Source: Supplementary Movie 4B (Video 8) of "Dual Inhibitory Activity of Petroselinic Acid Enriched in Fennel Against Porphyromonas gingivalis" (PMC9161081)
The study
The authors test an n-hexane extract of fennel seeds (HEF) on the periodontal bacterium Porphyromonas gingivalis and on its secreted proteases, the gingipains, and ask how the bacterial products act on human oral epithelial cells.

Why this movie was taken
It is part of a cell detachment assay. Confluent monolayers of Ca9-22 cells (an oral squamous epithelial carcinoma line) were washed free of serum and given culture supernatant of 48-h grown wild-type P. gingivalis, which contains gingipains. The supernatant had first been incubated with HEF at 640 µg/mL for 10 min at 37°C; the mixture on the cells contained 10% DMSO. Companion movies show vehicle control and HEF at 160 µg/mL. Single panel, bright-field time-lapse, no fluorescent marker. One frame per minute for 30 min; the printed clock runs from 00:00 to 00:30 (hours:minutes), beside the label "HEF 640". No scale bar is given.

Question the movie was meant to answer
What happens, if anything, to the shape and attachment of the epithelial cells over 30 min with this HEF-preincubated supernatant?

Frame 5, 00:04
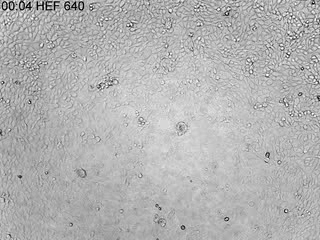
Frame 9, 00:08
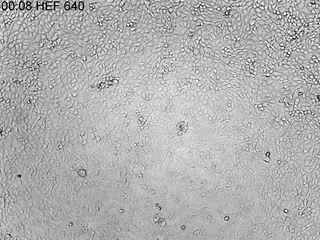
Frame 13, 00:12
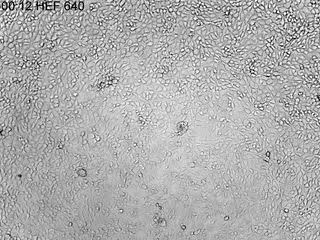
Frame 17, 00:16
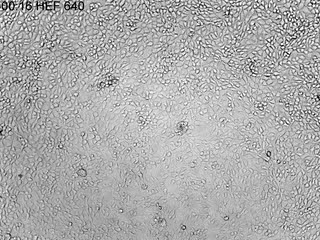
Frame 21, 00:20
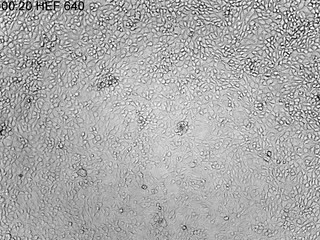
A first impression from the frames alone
Cells compact in place, then stall in a stable, still-attached intermediate state. Between about frames 5 and 17 the flat Ca9-22 cells become plump, bright-centred and sharply edged. They then change little to frame 31, keeping their neighbours and footholds. A partly inhibited protease that stays active should go on cutting anchors, so slower detachment would be expected rather than a plateau. A plateau suggests that residual gingipain activity ran out (progressive inhibition or autolysis), that only an accessible or sensitive set of adhesions was cut (perhaps cadherins but not basal integrins), or that DMSO or HEF caused a limited contraction unrelated to protease. Shape change and detachment appear separable here.

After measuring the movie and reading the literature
Treated cells thicken and slow without lifting off
In one movie, mouth-lining cancer cells given a bacterial enzyme solution pre-mixed with a high dose of fennel extract became more sharply outlined over about 25 minutes but stayed in place, and the recording is too short to tell whether the change stopped or only slowed.

First, what fails. The claimed stable stall is not shown. In this movie (1 of 1 at 640 ug/mL) three quarters of the fine-contrast rise is over at frame 17, but it goes on to about frame 25 and still creeps up afterwards. Curves fitted to the first 21 frames predict 10.19 or 9.06 at the end, and the observed 9.45 lies between them. Four of 23 measurable tiles, all in the lower row, change later than the rest. Apparent keyframes at 13 and 25 exaggerate stillness between them. All six movies end at 30 min.

What is seen: the flat sheet gradually acquires bright centres and dark outlines, with bright blobs rising from 151 to 838 and a rise at four of four thresholds. Cells keep their places: the local shift from frame 17 to 31 is 0.27 pixel, against 2.28 and 2.57 in the two vehicle movies, where the sheet opens and clumps. Synthetic shifts were recovered. Three of six movies (HEF 640, HEF 160, PA 500) show shape change with little displacement. Attachment itself was not tested.

Focus is not fully excluded. Drift is negligible after frame 2, but of 15 persistent dark marks 6 lost depth and none gained. That speaks against overall sharpening, yet allows a shift of focal plane. Individual cell area and elongation did not change measurably; the aspect test also misses rounding in vehicle A, so it decides nothing.

Cause is inferred. Residual gingipain cutting part of the adhesion fits the vehicle contrast, the mutant stills and graded protection. Against it, contrast and blob gain are larger at HEF 640 than at 160 (1.46 vs 1.30; 5.5x vs 2.5x), although displacement and flat area rank the other way. Extract- or solvent-driven contraction thus stays open; no HEF-only or mutant movie exists among the paper's movie legends.

The first reader's inference from plateau to spent protease is weak: vehicle contrast levels with similar timing, 94-96% by frame 25, while cells still move. In its favour, HEF 640 has the flattest relative tail. Cadherin against integrin cannot be judged.

The source already reports rounding, then detachment, with graded protection and intermediate stills; its movie page adds only first frames. Partial de-adhesion driving rounding is known in HeLa, and gingipain dose-dependence in keratinocytes. What remains new is a small kinetic detail in a single movie. Longer focus-locked records with HEF-only and gingipain-null arms would settle it.

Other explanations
All cause rivals are untested; they are not exclusive.
1. DMSO, osmotic, serum-free or HEF/fatty-acid contraction without protease: about 25%. For: no HEF-only or DMSO-only movie; HEF 640 exceeds HEF 160 in contrast and blob gain. Against: vehicle with DMSO changes far more; wild-type-dependent rounding in Fig 3C (whether those control stills held DMSO is not stated in the passages read).
2. Focus shift or clearing of haze as main cause: about 15%. For: hazy f1-3, contrast dip at f2, 6 of 15 marks lose depth. Against: regional, cell-scale outlines appear gradually with no field shift.
3. Protease ran out (progressive inhibition or autolysis): about 10%, as a reason for the levelling. For: flow falls 0.206 to 0.046 px/min and the tail is the flattest. Against: equivalent levelling in vehicle while movement continues; no activity time course.
4. Only a sensitive adhesion set was cut (cadherin before integrin): about 10%; no markers. Vehicle cells clump after losing spread, which does not favour cadherin loss first.
5. Codec prediction makes late frames look stiller: a contributor, since frame differences jump at f13 and f25; not the whole cause because f13 against f25 still gives only 0.31 px in HEF 640 and 2.24 in vehicle A.

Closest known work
Nearest: PMC9161081 (source, opened): rounding then detachment, both lowered by HEF in graded steps; left over is only the timing and residual change in one movie.
PMC10165398 (opened): in HeLa, Accutase-driven partial loss of adhesion causes gradual actomyosin-dependent rounding over 15 min; ROCK inhibition leaves treated cells spread. Same uncoupling principle; other enzyme and cell, no inhibitor-held intermediate.
PMC7198712 (opened): purified Rgps round and detach keratinocytes at 40 nM in 45 min, not at 4 nM; mostly adhesion substrates. Endpoint pictures, no HEF.
PMC7755767 (opened in part): a gingipain-regulating mutant detaches Ca9-22 less; no live shape course in passages read.
PMC5839262 (opened in part): gingipain inhibitors; no cell rounding assay found by the words searched.
PMC6932823 (abstract only): gingipains degrade JAM1.

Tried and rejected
Fits over f2-31 favour sigmoid over linear in HEF 640 (AIC -147 vs -69), but forecasts from f2-21 bracket the data. Flat-area fraction saturates to zero in vehicle and PA 500. Bright-body area and aspect fail on vehicle A. Late flow is near the noise floor and does not rank HEF 160, 640 and PA 500 (0.045, 0.046, 0.063 px/min). Clipping under 1% of pixels in HEF 640. PA 2000 excluded for early displacement and haze. Two script errors repeated (redone in 36). PA 1000 not opened (five-movie limit). Searches on DMSO contraction and gingipain autolysis gave no direct test. Withdrawn from the first draft: that HEF 640 is plainly milder than HEF 160, and that fiducials make focus unlikely without qualification.

